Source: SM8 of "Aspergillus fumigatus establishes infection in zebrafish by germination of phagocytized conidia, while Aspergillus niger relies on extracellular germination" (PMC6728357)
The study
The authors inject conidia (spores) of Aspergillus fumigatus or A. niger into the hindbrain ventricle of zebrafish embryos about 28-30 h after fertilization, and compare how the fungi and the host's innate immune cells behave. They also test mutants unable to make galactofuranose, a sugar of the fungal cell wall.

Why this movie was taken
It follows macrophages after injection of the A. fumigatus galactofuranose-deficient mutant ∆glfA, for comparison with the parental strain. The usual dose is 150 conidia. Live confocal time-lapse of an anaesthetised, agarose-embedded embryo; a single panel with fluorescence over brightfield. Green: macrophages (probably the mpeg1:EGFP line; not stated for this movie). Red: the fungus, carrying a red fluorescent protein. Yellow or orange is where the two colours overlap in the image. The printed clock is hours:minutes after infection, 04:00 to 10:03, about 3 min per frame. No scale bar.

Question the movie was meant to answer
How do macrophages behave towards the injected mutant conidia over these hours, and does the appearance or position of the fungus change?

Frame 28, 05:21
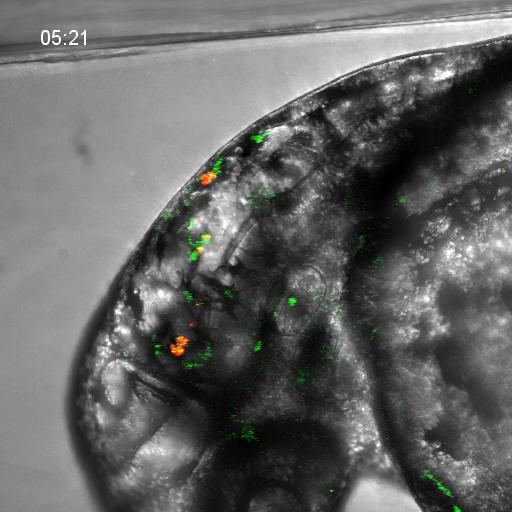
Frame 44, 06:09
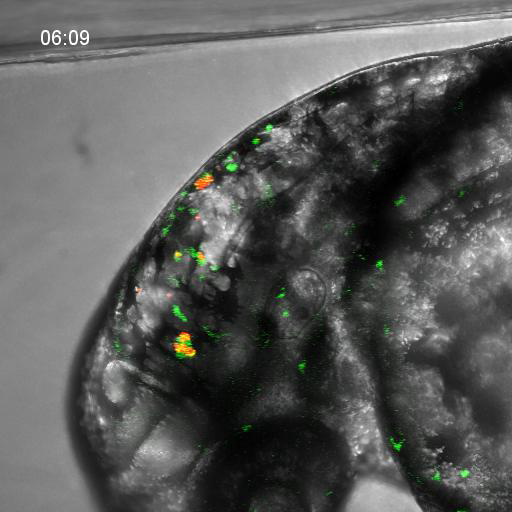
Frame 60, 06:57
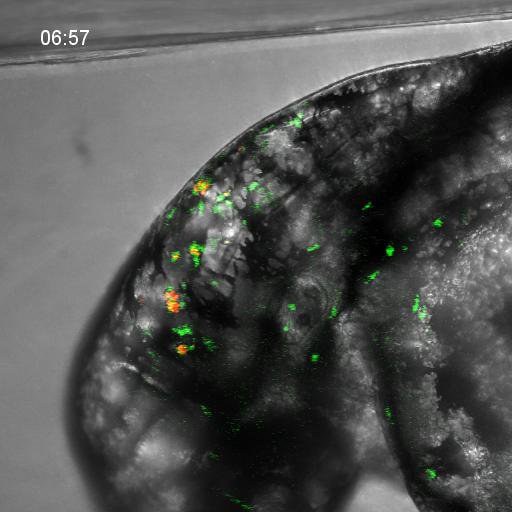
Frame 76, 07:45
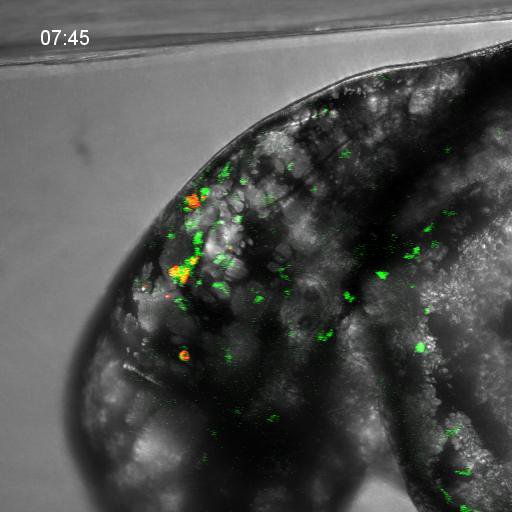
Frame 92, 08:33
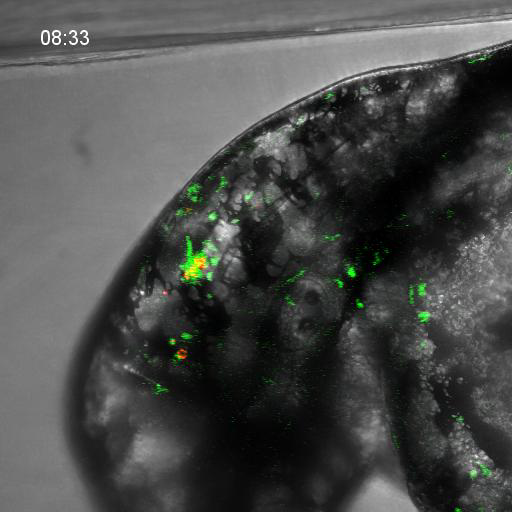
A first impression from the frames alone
Most of the deep fungal load leaves as one body while a smaller part stays. The frames show the compact deep group stretch, part by about frame 55, and send its larger piece toward the middle group, which it reaches by about frames 71-76. The smaller piece stays near its original place. A stationary remnant argues against whole-embryo drift, and conidia are not motile, so phagocyte transport is the likely inference. Moving much of a pooled load together suggests either several host cells migrating collectively or one heavily loaded cell. It also suggests that neighbouring host cells differ in whether they settle or migrate after loading. The carrier and the cell borders are not resolved.

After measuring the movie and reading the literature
Loaded immune cells regroup, moving spores in bulk
In one fish embryo infected with a mould, separate spore-loaded bodies, most likely macrophages, gathered deep in the head, and then about three quarters of that group moved away together to join another group while a smaller piece stayed behind.

What cannot be decided should come first. This movie has no labelled nuclei or borders and no depth stack, so the number of carrier cells and whether they moved in a coordinated way are untested. The event was counted once, in one embryo, and no comparable large departure was found in five other movies.

Within those limits the observation is real. The deep red group is one object for many frames, stretches at frames 48-54 and divides at frame 55 into pieces of 259 and 75 pixels. The larger piece moves about 55 pixels in 45 minutes and fuses in the image with its neighbour at frames 77-78. The smaller piece stays until the end. The tissue shifts by less than 2 pixels, and a dim red speck beside the path stays put whenever it is detected, in 16 of 21 sampled frames. Spores cannot crawl, so transport by host phagocytes is by far the likeliest cause.

The earlier frames help. The deep site began with one loaded body, and three others were seen to join it, at about frames 16, 26 and 32. A group made of several loaded macrophages, some of which later left, is therefore the simplest reading. Some measurements weaken it. Red areas do not add up step by step: the second joiner left no increase, and the walker's own area varied from 76 to 115 pixels. The remnant is smaller than the original resident and was not traced to it. The moving piece dimmed and recovered, which points to changing depth. One large or fused cell, or cells only overlapping in depth, remain possible. The reader's further idea, that neighbouring cells differ in whether they settle or migrate, is not supported by one event.

In the parental-strain macrophage movie two loaded bodies come together, part and come together again, so joining and parting occur without the mutation. In the macrophage-depleted embryo red tracks run mostly parallel. Dense signal limits the negative result in the other movies.

The source paper already says that laden macrophages form discrete clusters and that conidia move and gather through macrophages, mostly before 7 hours. It does not describe a cluster dividing and relocating. The nearest other paper opened reports tight, dynamic macrophage clusters around this fungus over days. What is left as new is one well-seen example of a cluster dividing, with regrouping still going on after 7 hours in this embryo. Labelled macrophage nuclei followed in three dimensions in several embryos would decide whether a group of cells or one loaded cell moved.

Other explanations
1. One heavily loaded, possibly fused macrophage carried the larger piece: about 20%. For: compact movement. Against: several bodies entered earlier and two lobes are often visible, but fusion after joining is not excluded.
2. Separate cells at different depths that only overlapped in the image: about 15-20%; it affects the claim of one group, not the movement. Against: one object for about 20 or more frames. Not decisive without depth.
3. Unlabelled neutrophils as carriers: about 5%. Against: little early neutrophil entry is stated for SM4 and SM9 and seen in SM9, in other embryos.
4. Fluid or tissue flow: under 3%. Drift is at most 1.8 px; remnant and speck stay. The speck may be fixed in tissue, so it is only a partial test of fluid flow; SM13 adds support.
5. Splice or display artefact: under 2%.

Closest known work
Nearest opened, PMC6728357 (source): macrophage-driven gathering of conidia into clusters is reported for these movies. Same process. Left as new: one cluster dividing, its larger part relocating and a piece staying.
PMC6091969 (opened, passages): A. fumigatus in the zebrafish hindbrain; tight, persistent, dynamic macrophage clusters whose size changes over days, and extrusion of a cluster in two larvae. Differs in day-scale imaging; no hour-scale partial departure in the passages read, but the whole paper was not read.
PMC5874920 (opened, passages): Mucor spores held in phagocyte clusters; no split and relocation in the passages read.
PMC6746390 (abstract only): neutrophil-to-macrophage conidial transfer; a different event.
Departure of infected macrophages from mycobacterial granulomas is a recalled lead; PMC3134310 could not be opened.

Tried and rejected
Drift and repeated frames and flow (partial test). Adding red areas to count cells: tried, and not reliable, because area did not rise at the second join and the walker's area varied. Total red as a load measure: rejected, it changes with depth or focus. Dependence on the mutation: not testable with one embryo per strain; SM3 shows joining and parting in the parental strain. The top group: it drifts towards the middle cluster and dims by f85-89, but its fusion was not seen, so it is not used as evidence for collective gathering. The middle cluster's later red rise (about 270-310 px at f85-93 to 469 px at f121) has no identified source.

